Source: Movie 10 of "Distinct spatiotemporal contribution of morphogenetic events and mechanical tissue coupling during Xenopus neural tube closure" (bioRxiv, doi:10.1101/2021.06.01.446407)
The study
The authors film living Xenopus laevis embryos during neural tube closure, follow single cells, and block or induce particular cell behaviours. They ask what convergent extension (tissue narrowing and lengthening by cell intercalation), apical constriction (shrinking of the cells' outer surface) and the surrounding surface ectoderm each contribute.

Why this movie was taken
Shroom3, a known regulator of apical constriction, was knocked down with a morpholino. By the general methods, 30 ng per blastomere was injected into dorsal blastomeres at the 4-cell stage to target the neural plate. One embryo is shown in one panel, with no control alongside. Magenta outlines the cells; it is probably a membrane-targeted fluorescent protein, but the caption does not name the marker. Not all cells are labelled. Confocal imaging, 10x objective; frames 3 min apart. No clock, scale bar or orientation label is seen in the frames supplied; the exact starting stage is not stated.

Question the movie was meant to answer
When Shroom3 is reduced, does the shape of the neural plate change over time, and if so where and how?

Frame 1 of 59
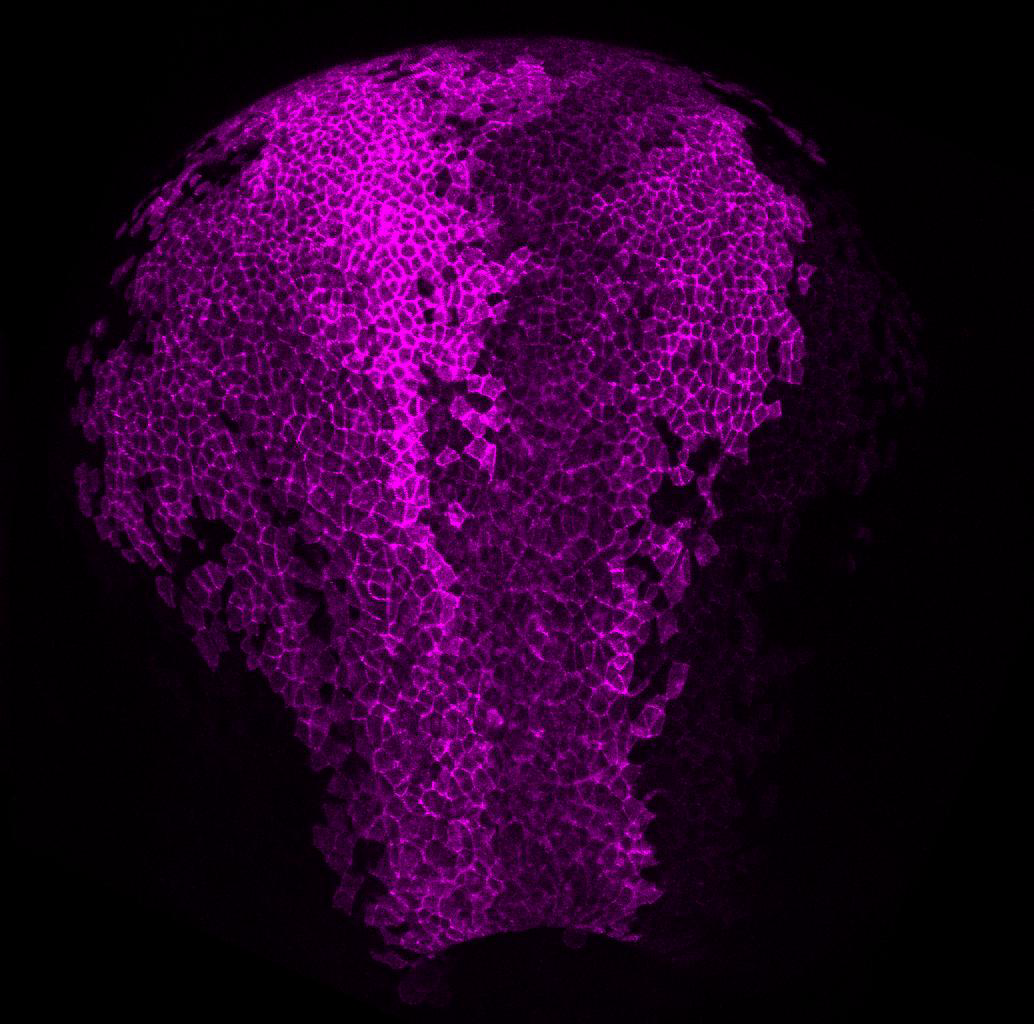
The neural plate of this Xenopus embryo still lies open as a sheet, broad at what is probably the future brain and narrow toward the future spinal cord, with no raised, meeting folds. That keyhole shape suggests convergent extension has already begun to narrow the trunk, although a single frame cannot show movement and the labelled patch need not match the plate's true border.

Normally, plate cells intercalate toward the midline, narrowing and lengthening the tissue. In other work, Shroom3 recruits Rho kinase to apical junctions, where actomyosin shrinks the outer cell surface and helps the sheet bend. Surface ectoderm flanks the plate and may help bring the folds together. With Shroom3 reduced, the movie asks which shape changes survive when apical constriction is weakened.

The cells form a continuous epithelium of polygonal apices, so the knockdown has not visibly broken it apart. Apical sizes vary: many anterior cells are small and tightly packed, while many trunk cells are larger. Without a control or earlier frame, small apices cannot be read as constriction. Bright, dim and unlabelled cells sit side by side, probably reflecting uneven inheritance of the injected marker; morpholino dose may vary too, but brightness does not measure it.

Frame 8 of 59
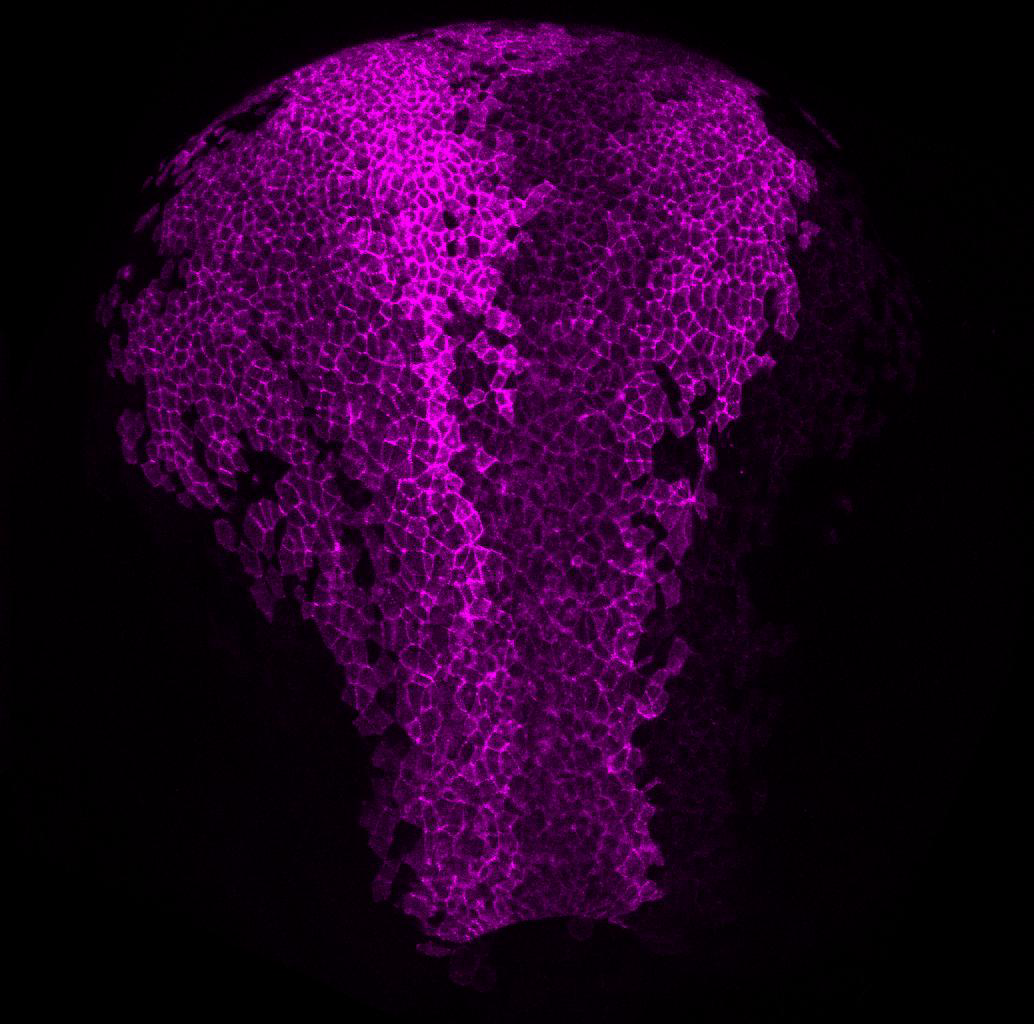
Over about 21 minutes the neural plate narrows and lengthens while staying an open sheet, so convergent extension is probably continuing despite Shroom3 knockdown. Trunk cells on opposite flanks come about 11-13% closer together. Patches of cells in mid-plate move headward while the labelled cells at the tail end barely shift, so the tissue between them lengthens by about a tenth. The broad anterior plate narrows less, by only about 5%. This supports the earlier reading of the keyhole shape.

Cells exchanging neighbours toward the midline would produce this change, but individual exchanges cannot be resolved here. Much of the apparent convergence comes from one flank moving inward while the other stays nearly still, so slight embryo rolling may contribute. Flanking ectoderm could also push, although in other work its inward movement is passive and driven by the neural plate [PMC9868421].

Anterior apices show no clear coordinated shrinkage, and no folds rise. Two embryos from the same study that go on to close normally (Movies 8 and 9) are just as open this early and narrow at similar rates. Bending has therefore probably not begun yet, and the flat plate says nothing so far about constriction.

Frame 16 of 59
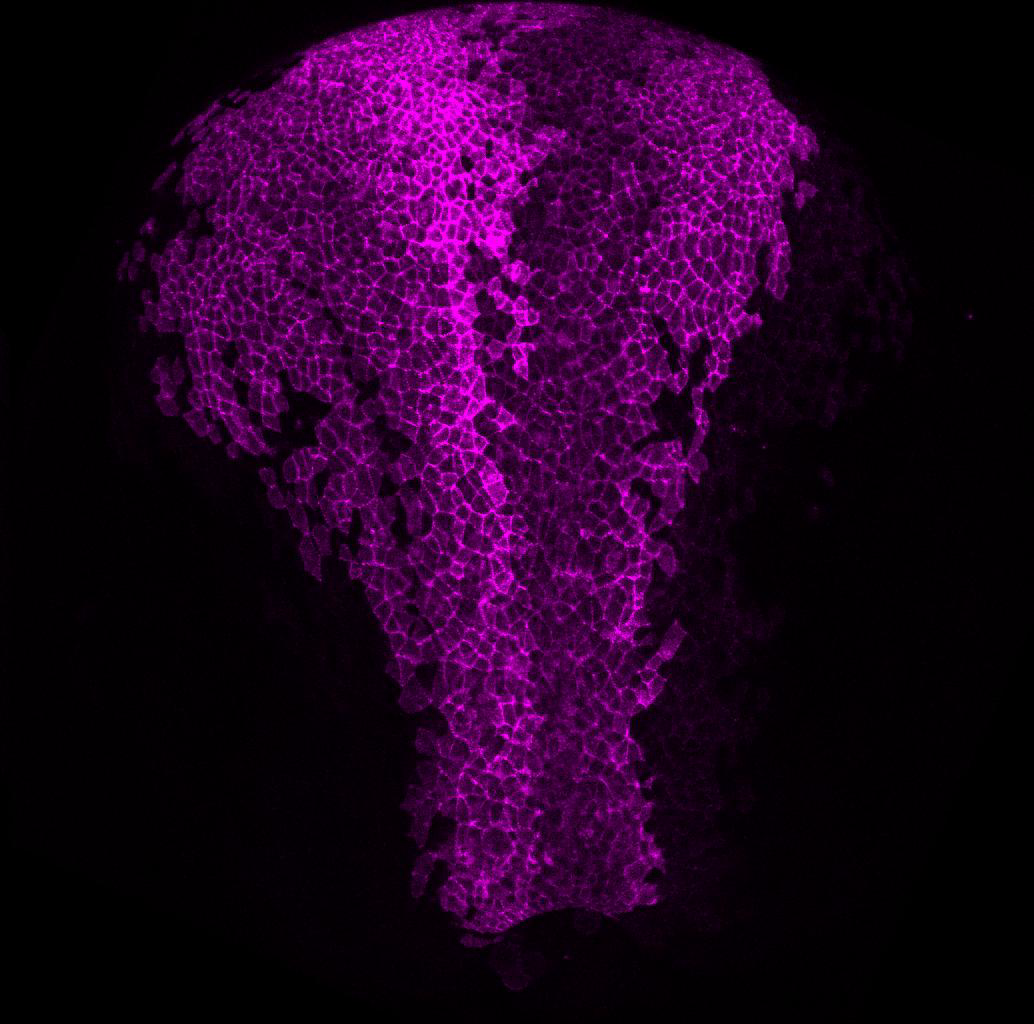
The neural plate keeps converging and extending over about 24 minutes of Shroom3 knockdown, so this movement evidently does not need full Shroom3 levels. Trunk cells on opposite flanks come 11-16% closer, against 4-5% across the widest brain plate, with a smooth gradient between. A mid-plate cluster of unlabelled cells moves headward further than the tail edge does, lengthening the tissue between them by 7-9%. The foremost landmarks travel headward together with little stretching, while the rear brain plate, ahead of the trunk, stretches by about 5-12%. Extension is strongest in the front half of the trunk, where intercalation is probably most active.

One flank again does most of the moving, but the boundary between bright and dim cells, probably near the midline, shifts in the same direction by a quarter to a half as much. Rolling or drift therefore explains part of the asymmetry, while the narrowing itself looks real.

Anterior apices still show no clear coordinated shrinkage, and no folds approach each other. Normally closing embryos of the same study (Movies 8 and 9) look alike at a comparable time, so this is what an early stage should show.

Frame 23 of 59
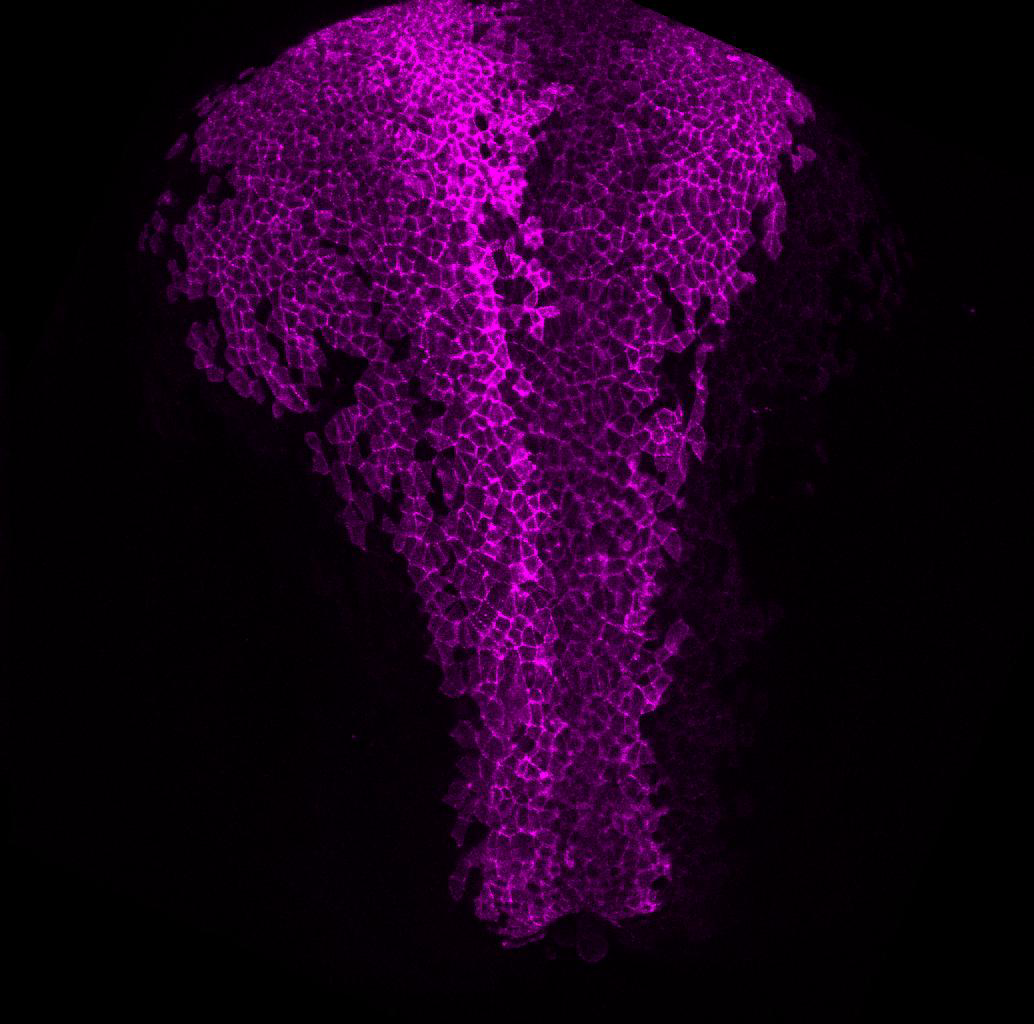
The trunk plate goes on narrowing at a steady pace through these 21 minutes of Shroom3 knockdown. Trunk cells on opposite flanks come another 10-15% closer, while the broad anterior plate loses only about 3-5%. Headward movement rises steeply along the body: rear-trunk cells stay almost still, mid-trunk cells advance slightly, and cells around the unlabelled mid-plate cluster advance several times further. Lengthening is therefore uneven, with landmarks in the front half of the trunk separating by 10-14% and those in the rear by only 0-3%. The front trunk probably pushes the anterior plate forward over the embryo's curve; in the same study, this anterior movement is reported lost in embryos depleted of the convergent-extension regulator Vangl2.

Most trunk apices stay polygonal rather than becoming drawn out along the axis, which favours neighbour exchange over simple cell stretching, though I cannot follow single exchanges. The near-midline label boundary again shifts with the more mobile flank, so some rolling persists.

The anterior plate remains wide, without clear coordinated apical shrinkage or approaching folds. Convergence there lags behind the trunk, but the same lag appears in normally closing embryos (Movies 8 and 9), so at this stage it reflects normal regional behaviour and not yet a constriction defect.

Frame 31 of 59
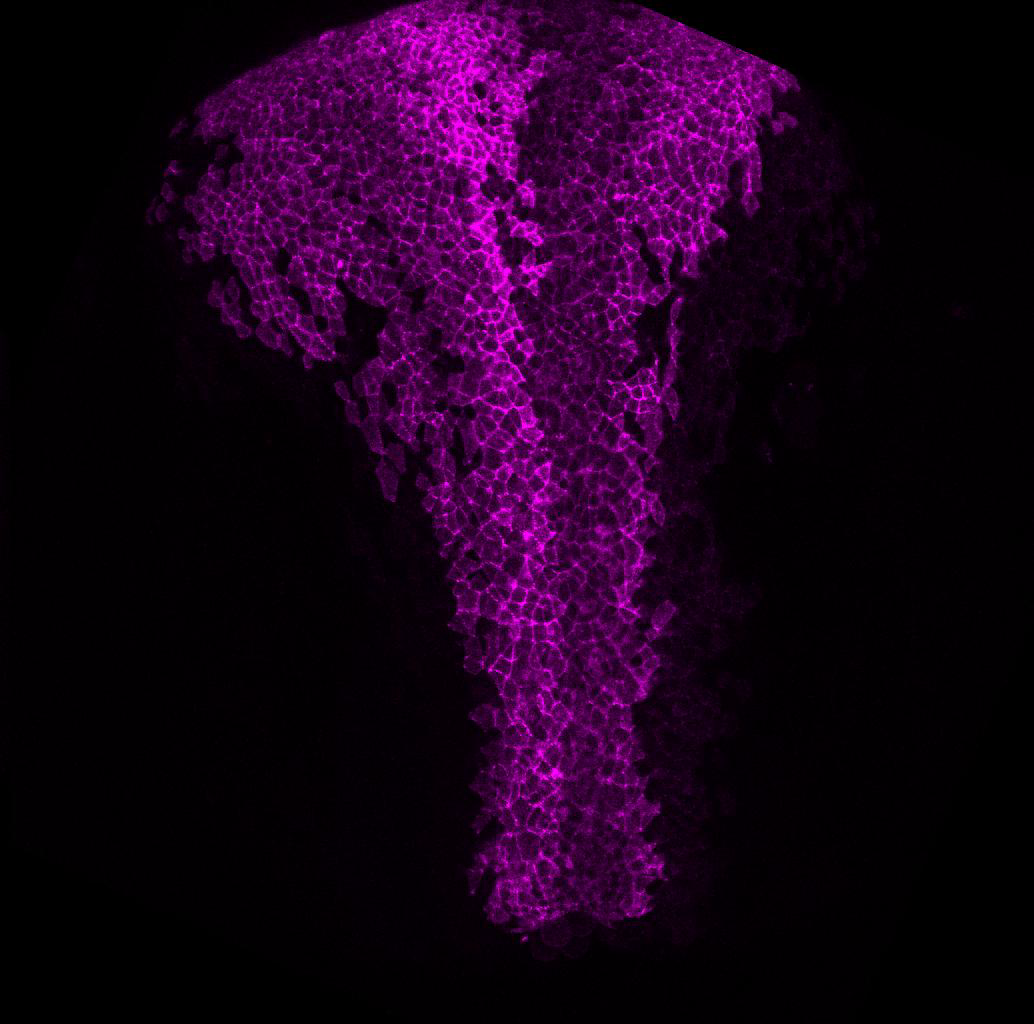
The converging plate now draws in from both flanks, so rolling explains less of the narrowing than it did earlier. Over these 24 minutes most trunk cells on opposite flanks come about 10-15% closer, while the near-midline cluster of unlabelled cells moves headward with little sideways shift. The tail edge again barely moves, so the tissue between it and that cluster lengthens by roughly 7%. Convergent extension therefore persists under Shroom3 knockdown, most likely through neighbour exchange, since trunk apices remain polygonal.

The shoulders where the broad plate meets the trunk move inward and headward strongly, while the widest anterior region narrows only about 3-6%. The keyhole is thus sharpening: a slender trunk beneath a still-wide presumptive brain plate. Pulling by converging trunk tissue probably moves the shoulders; a push from lateral ectoderm is less likely, because in other work that tissue moves inward passively [PMC9868421].

Anterior apices show no clear coordinated shrinkage, and no folds approach. Normally closing embryos of the same study (Movies 8 and 9) are also still open at a comparable time, although one already narrows faster, by 11-13% across its brain plate. Starting stages may differ, so this flatness cannot yet be blamed on weak constriction.

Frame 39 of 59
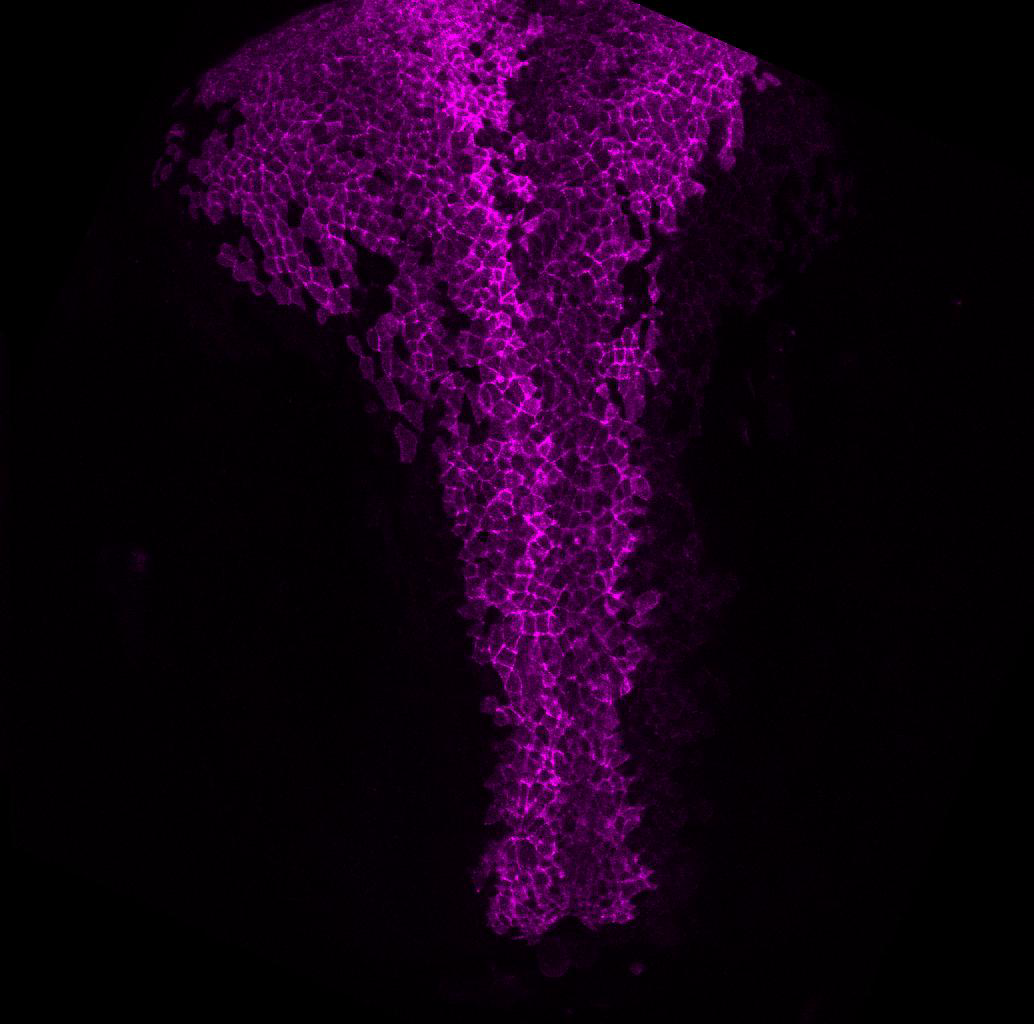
Convergent extension keeps elongating the trunk plate under Shroom3 knockdown. Over these 24 minutes most trunk cells on opposite flanks come about 9-14% closer, with both flanks moving inward around a near-stationary midline. The cluster of unlabelled midline cells advances headward and mid-trunk cells advance much less. The tail edge stays put, but rear-trunk cells just ahead of it begin to slip tailward, so extension is starting to run both ways. Lengthening is greatest from just behind the shoulders to mid-trunk, where landmarks separate by roughly 10%. Most central trunk apices remain polygonal, again favouring neighbour exchange.

Some cells along the shoulder edges look drawn out parallel to the border, probably stretched passively as the trunk lengthens beside them. On one flank, a slender marginal strip narrows to a broken line, through stretching or perhaps tilting at an early fold; this projected view cannot tell which.

The widest brain plate narrows only 3-4%, and its apices still show no clear coordinated shrinkage. In two normally closing embryos (Movies 8 and 9) convergence has sped up by a comparable time, to roughly 15-35% in the trunk and 8-20% across much of the brain plate, with visibly smaller trunk apices in one. The knockdown plate shows no such acceleration in either region, which fits impaired constriction, allowing for uncertain stage matching.

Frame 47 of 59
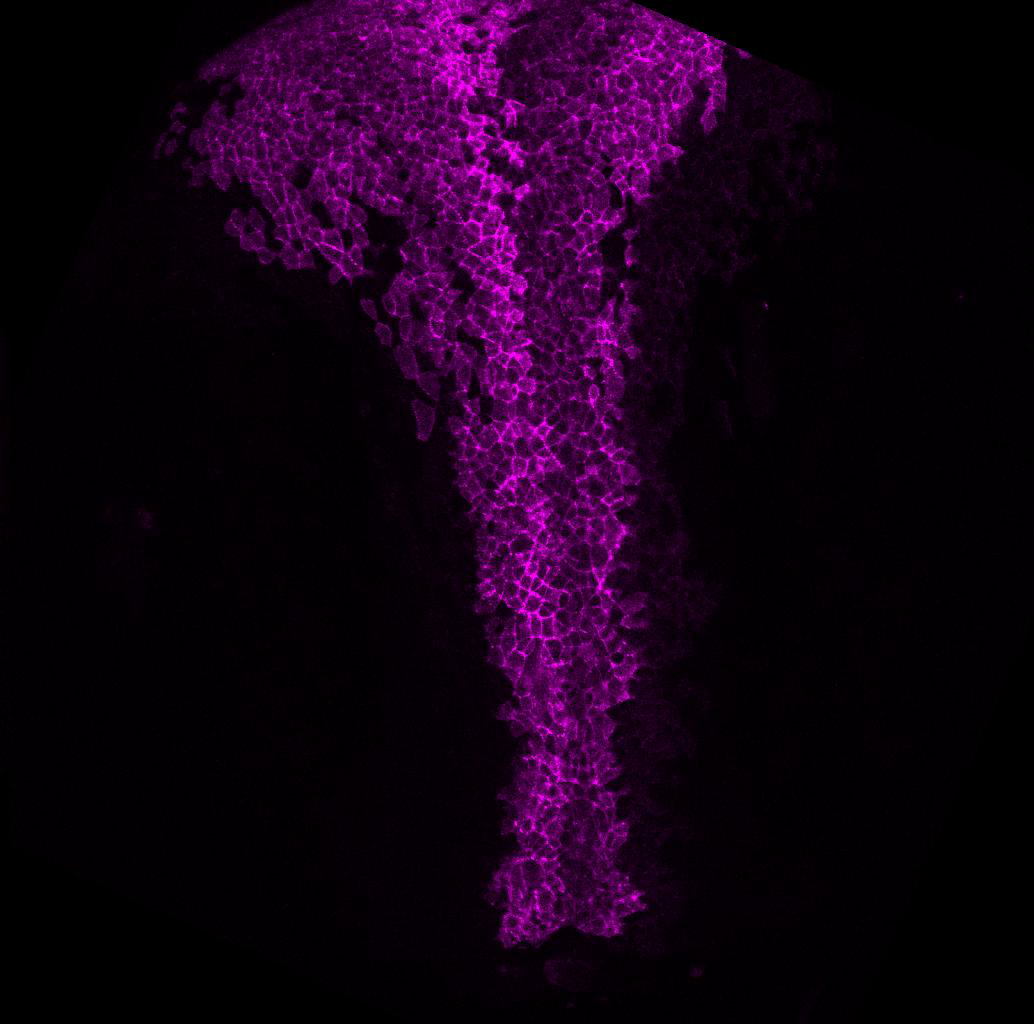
Convergent extension keeps reshaping the trunk under Shroom3 knockdown, with no sign of stalling. Over these 24 minutes trunk cells on opposite flanks come another 9-17% closer, with both flanks moving inward around a nearly stationary midline. The unlabelled midline cluster advances headward, cells halfway down the trunk hardly move, and rear-trunk cells now move clearly tailward. The trunk is thus extending in both directions from a still point near its middle. Ahead of that point the tissue lengthens by roughly 9%, but behind it by only 3-4%, probably through neighbour exchange strongest toward the shoulders.

On one flank, a patch of boxy marginal cells moves inward and headward and its apices narrow from side to side. This could be real narrowing, or tilting as a shallow fold forms; the projected view cannot separate them, and any fold remains far from its partner.

The brain plate's widest part narrows only about 4%, without clear coordinated apical shrinkage. The authors place normal completion of neural tube closure at about this point of the recording (Movie 13), and in one closing embryo (Movie 8) the trunk folds are almost together. Here both trunk and brain plate are still open, so knockdown leaves convergence running while bending and closure fail along the whole plate.

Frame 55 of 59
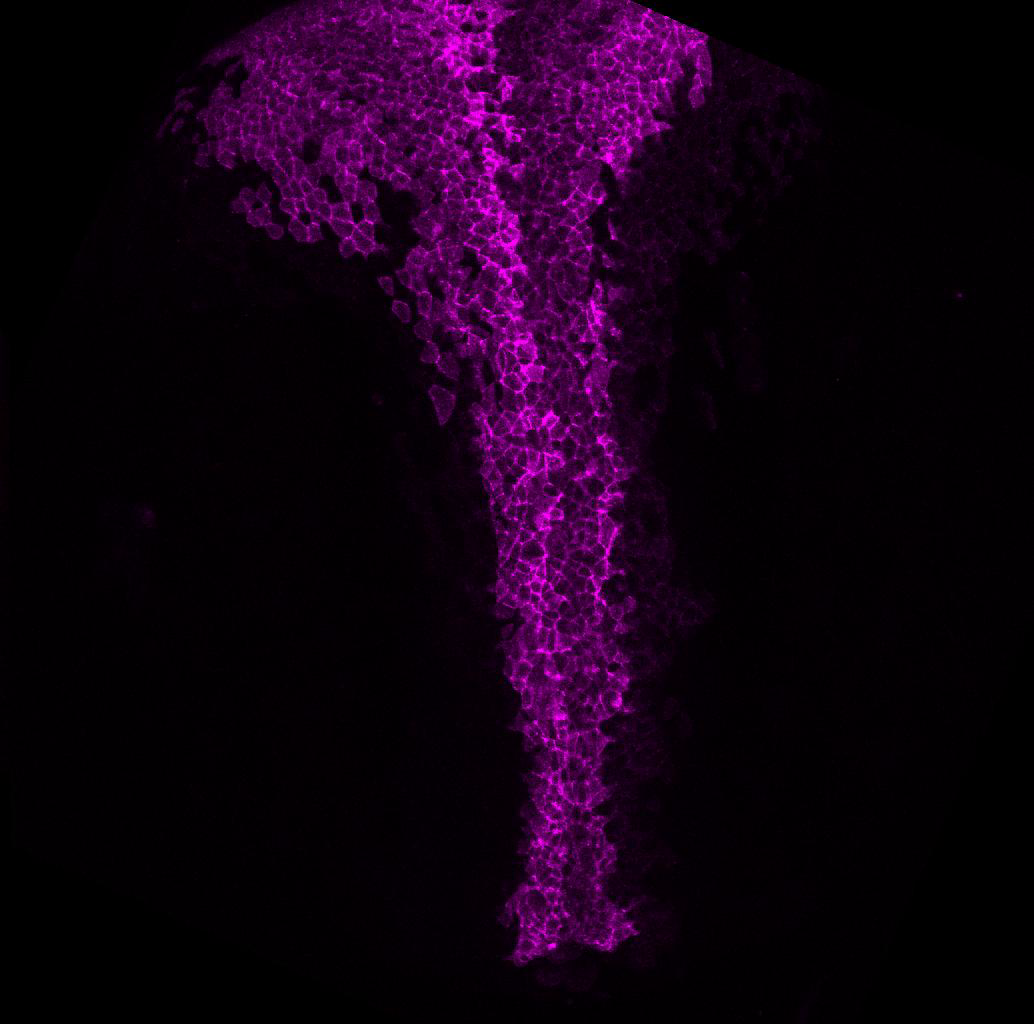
Convergent extension continues at an undiminished pace in the trunk despite Shroom3 knockdown, and the tissue goes on lengthening in both directions. Over these 24 minutes trunk cells on opposite flanks come 11-17% closer, slightly more in the rear half. Both flanks move inward while cells near the shoulders advance headward, rear-trunk cells move tailward, and the tail edge itself, previously almost fixed, now shifts backward. The cluster-to-tail distance grows by about 6%. Neighbour exchange is directly supported: in the authors' close-up of this same embryo (Movie 13), four adjoining trunk cells make a T1 exchange around this time, as one diagonal pair draws together and the other separates. Normally, exchanges have stopped by this stage, according to the authors.

On one shoulder, marginal cells that had been drawn out become rounder as their patch moves inward and headward, so whatever stretched or tilted them has probably eased. On the other flank, the boxy patch grows more slender still, by narrowing or tilting.

The widest brain plate narrows only about 4-6%, without clear coordinated apical shrinkage or approaching folds. In normally closing embryos (Movies 8 and 9), narrowing across much of the brain plate has risen to about 18-38% over a comparable interval. The slow anterior narrowing therefore fits lost apical constriction, while the narrow trunk also stays unclosed.

